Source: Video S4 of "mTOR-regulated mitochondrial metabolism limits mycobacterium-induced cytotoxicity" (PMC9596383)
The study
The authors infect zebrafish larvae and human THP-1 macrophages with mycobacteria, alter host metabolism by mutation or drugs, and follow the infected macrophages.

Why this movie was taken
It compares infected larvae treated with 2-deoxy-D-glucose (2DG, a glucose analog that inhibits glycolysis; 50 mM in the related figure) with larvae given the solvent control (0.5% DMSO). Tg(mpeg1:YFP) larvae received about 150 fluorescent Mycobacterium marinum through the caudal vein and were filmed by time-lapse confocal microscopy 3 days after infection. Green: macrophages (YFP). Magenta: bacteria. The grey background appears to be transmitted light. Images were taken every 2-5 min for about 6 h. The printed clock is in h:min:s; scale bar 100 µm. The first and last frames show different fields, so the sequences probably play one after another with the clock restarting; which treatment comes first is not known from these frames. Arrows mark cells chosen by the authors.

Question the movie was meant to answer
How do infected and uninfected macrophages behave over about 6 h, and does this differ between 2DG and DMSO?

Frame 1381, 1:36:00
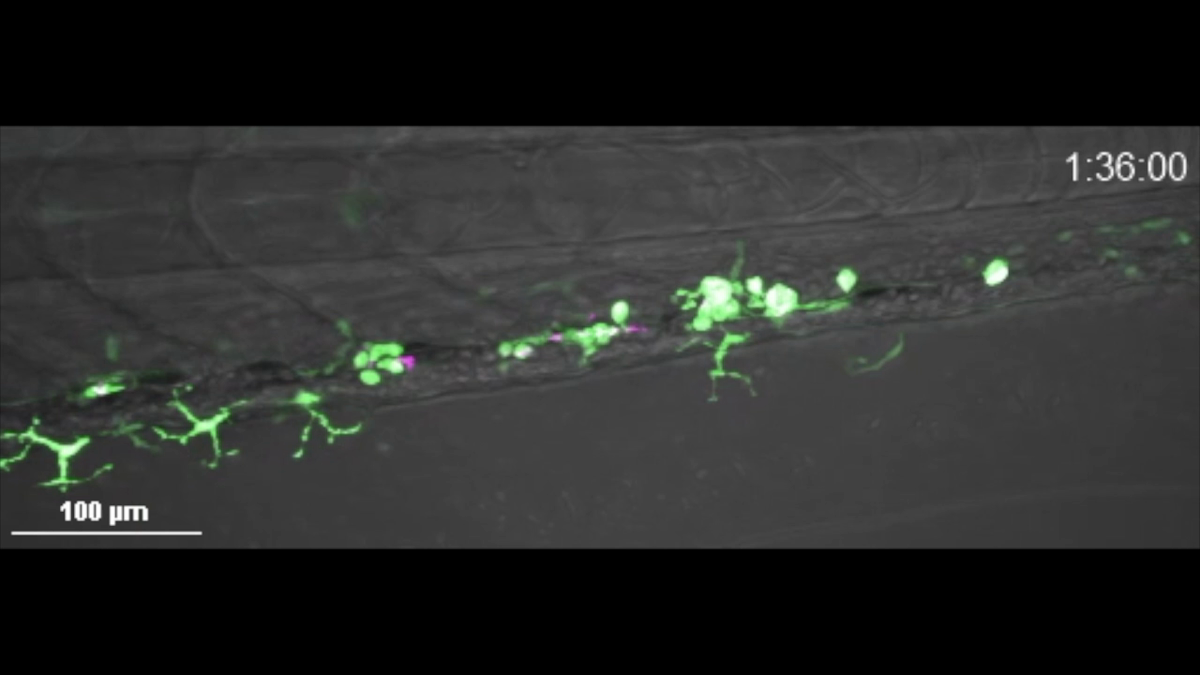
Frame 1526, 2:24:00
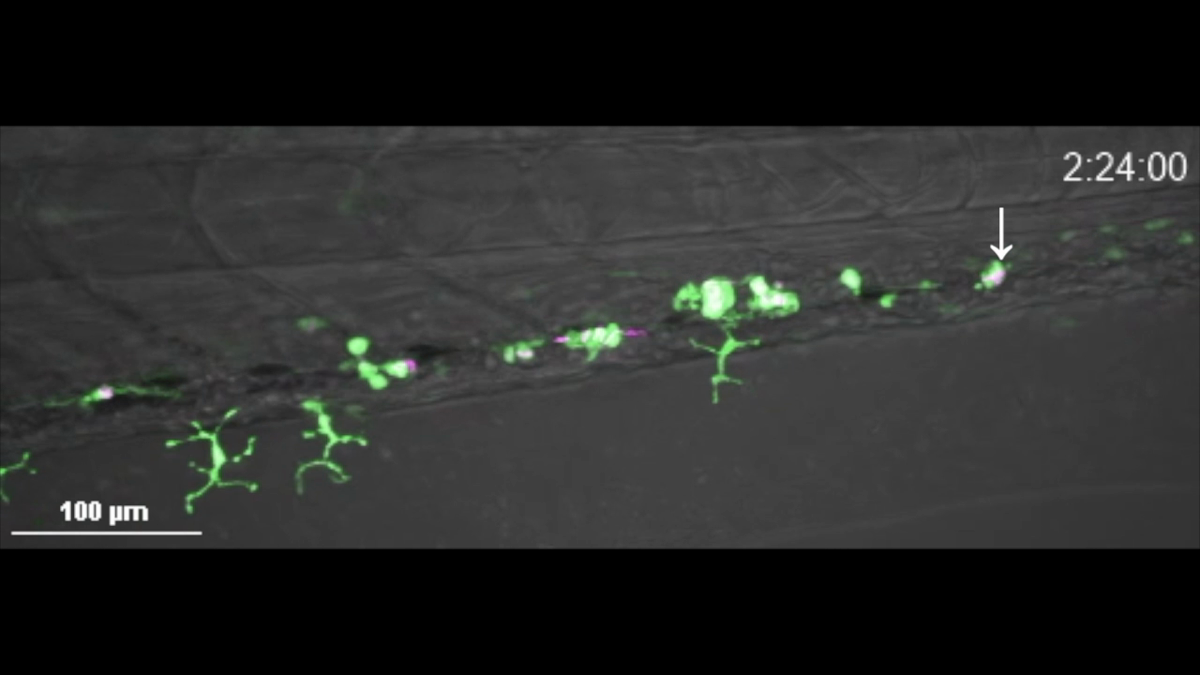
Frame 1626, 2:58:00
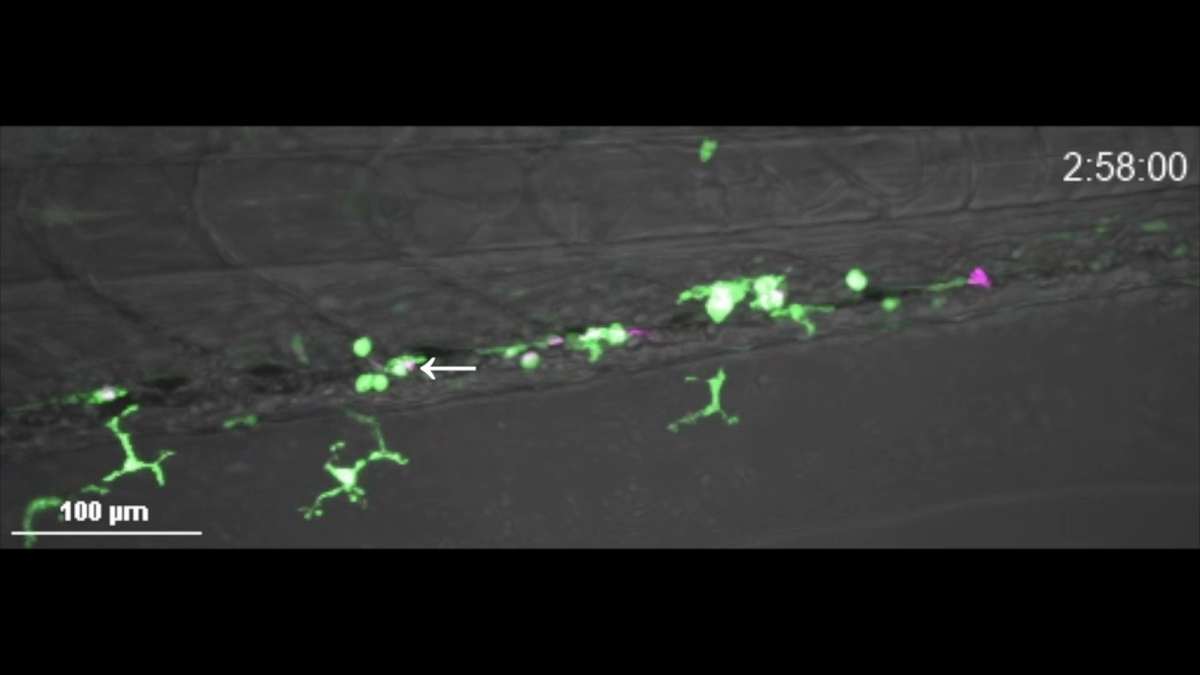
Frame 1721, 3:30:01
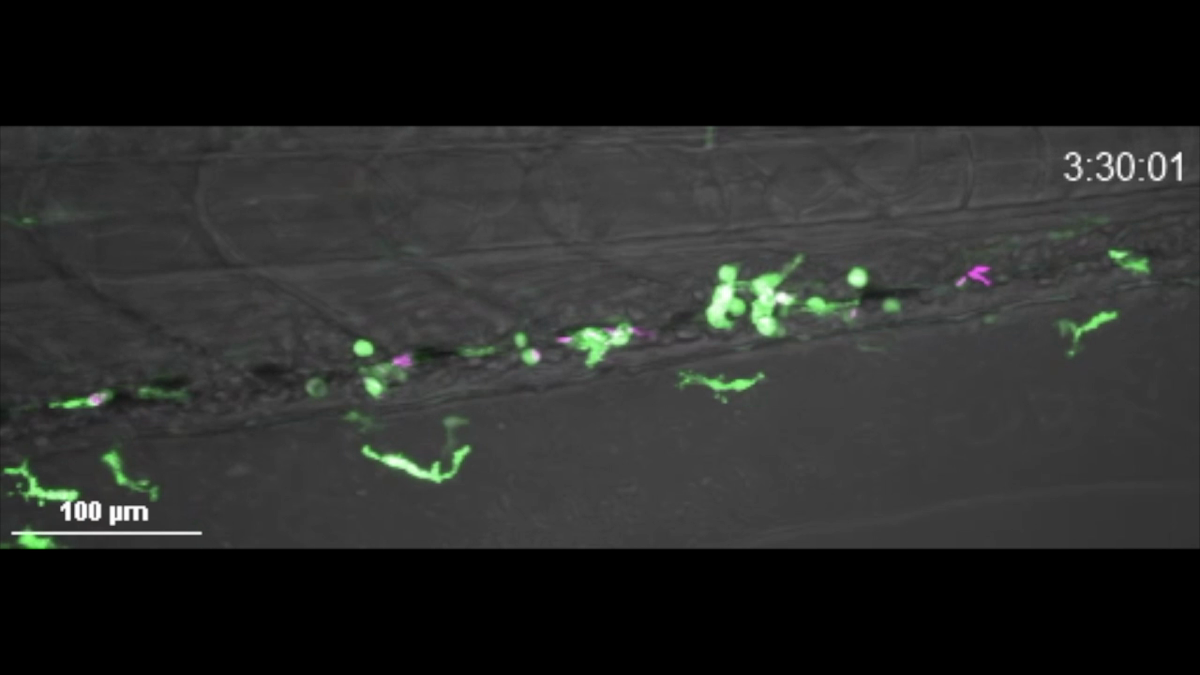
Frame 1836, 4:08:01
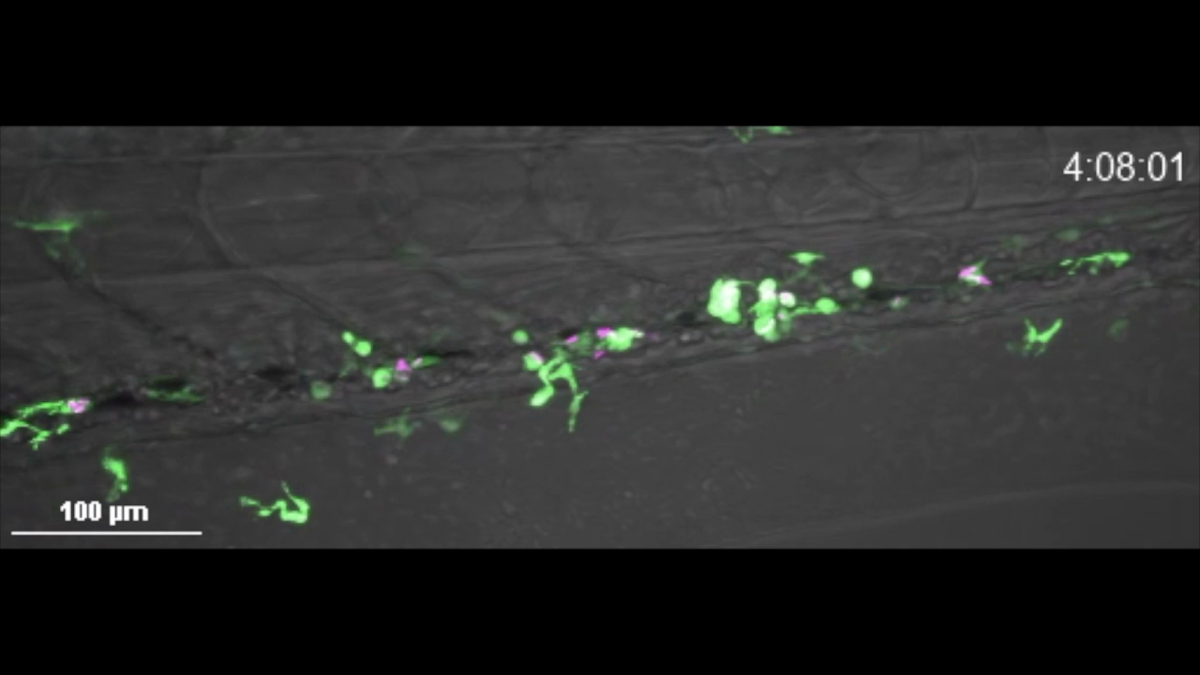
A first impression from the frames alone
Host loss follows at least two time courses: abrupt within one interval, or staged blebbing over about 10-14 min. Frames and notes: the far-end host blebs from about 2:16 and is reduced to dim remnants by 2:24 and bare bacteria by 2:26-2:30. The hosts at 0:56-0:58, 4:30-4:32 and 5:36-5:38 lose their main YFP signal in one two-minute step, although the 4:30 cell had been lobed and blebbing since 4:16. Established: apoptosis usually shrinks and blebs cells, whereas membrane rupture releases cytosolic fluorescent protein quickly. Inference: either there are two death types, or all share a final rupture preceded by a blebbing phase of variable length. A single label of 'death' could hide this.

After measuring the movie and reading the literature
Infected macrophages change shape, then empty quickly
In one 2DG-treated fish, all four named infected macrophages changed shape or bulged for roughly 4-14 minutes and then lost most of their fluorescence within one or two 2-minute frames, while a fifth, overlapped cell faded more slowly, so the sharp split into two kinds of loss is not established.

Untested first: this movie has no permeability, caspase or gasdermin reporter, and I did not measure how often surviving infected macrophages bleb. Cause and death type therefore stay open.

The finding says infected macrophages in the 2DG fish are lost along at least two time courses. Loss of the host's green signal is real at 4 of 4 named places, leaving bacteria visible. The split into two courses is weak. Two cells listed as abrupt show a prior shape change: the one lost at 0:56-0:58 puts out a spike and a bud from 0:52, and the one lost at 5:36-5:38 is smooth at 5:28, buds at 5:30, dims from 38 to 27 units and then falls to 4. The cell lost at 4:30 was lobed for 14 minutes, as the first reader noted. The supposedly staged far-end cell blebs from about 2:14 and loses most signal over two intervals, 92, 69 and 19 units. Its later tail coincides with the fading of the authors' arrow and should not be read as staged decay. So 4 of 4 cells show a lead-in of roughly 4-14 minutes, and main loss takes one interval in three and two in one.

Evidence against one shared course: a fifth arrowed cell fades from 61 to 26 over three intervals, although other green cells and probably an arrow lie in the box; one dying cell in Video S2 shows no resolvable blebs; the far-end cell is saturated; the 4:30 cell overlaps a neighbour and its box brightened before loss; and the far-end control cell drifted from 81 to 53. I put a single sequence with variable lead-in at about 65%, and two or more death types at about 25%.

The source paper already scores death as annexin V-positive membrane and blebs followed by fluorescence loss and shows this in Figure 2D and Video S1 for an mtor mutant cell. Figure 5, for the 2DG experiment, plots only numbers and percentages. Rapid GFP escape after permeability is known in cultured macrophages, and coexisting death types have been sorted with reporters in infected THP-1 cells. What remains is timing for four cells in one fish.

One cell, measured cleanly, becomes rounder again just before emptying (0.83 to 0.95). My matching figure for the far-end cell is withdrawn, because its outline appears to fuse with the arrow. Two automatic hits in DMSO were not inspected, so nothing is claimed about treatment.

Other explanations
1. Two or more death types. For: E's slower fade and the blebless S2 cell. Against: A and D, listed as abrupt, both show buds first, and leads form a spread of 4-14 min rather than two groups, though n=4 cannot show one group. Needs caspase/gasdermin reporters, not available. About 25%.
2. Cells leaving the focal volume or carried off: bacteria still visible afterwards by eye, neighbours largely stable, z-stacks imaged. About 5%; more for C and E.
3. Shape changes are ordinary motility, unrelated to death. Not tested in surviving infected cells; uninfected round neighbours stayed round over the windows measured. About 5%.
4. Display effects (contributors, not a full explanation): saturation in B, and the fading arrow in B's box, which mimics a staged tail.

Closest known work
Nearest: PMC9596383 (source, opened): same order, blebs then loss of macrophage fluorescence, in an mtor-/- fish with a membrane reporter. Left as new: only the per-cell lead and loss times in 4 cells under 2DG with cytosolic YFP.
PMC5682879 (opened, passages): in cultured mouse macrophages, GFP falls precipitously 4-5 min after permeability begins; pyroptosis, no mycobacteria.
PMC7210277 (opened, passages): single-cell time-lapse of M. tuberculosis-infected THP-1 cells sorts deaths into pyroptotic, necrotic and apoptotic (blebs, no DRAQ7), so coexisting death types are already documented; uses reporters absent here.
PMC13275888 (opened, passages): lytic death in zebrafish M. marinum infection; no single-cell time course in the passages read.

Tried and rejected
Separating two decay classes: main loss takes 1 interval in A, C, D and 2 in B, with E slower but overlapped. B's solidity drop, used in my first version, is withdrawn because the object appears to fuse with the authors' arrow. B's tail at 2:28-2:32 is withdrawn for the same reason. The clock crop failed; the frame index was used and matches printed clocks seen in a check. The loss screen misses crowded cells, so it cannot compare DMSO with 2DG. Timing in Video S2 was given up because of brightness jumps.

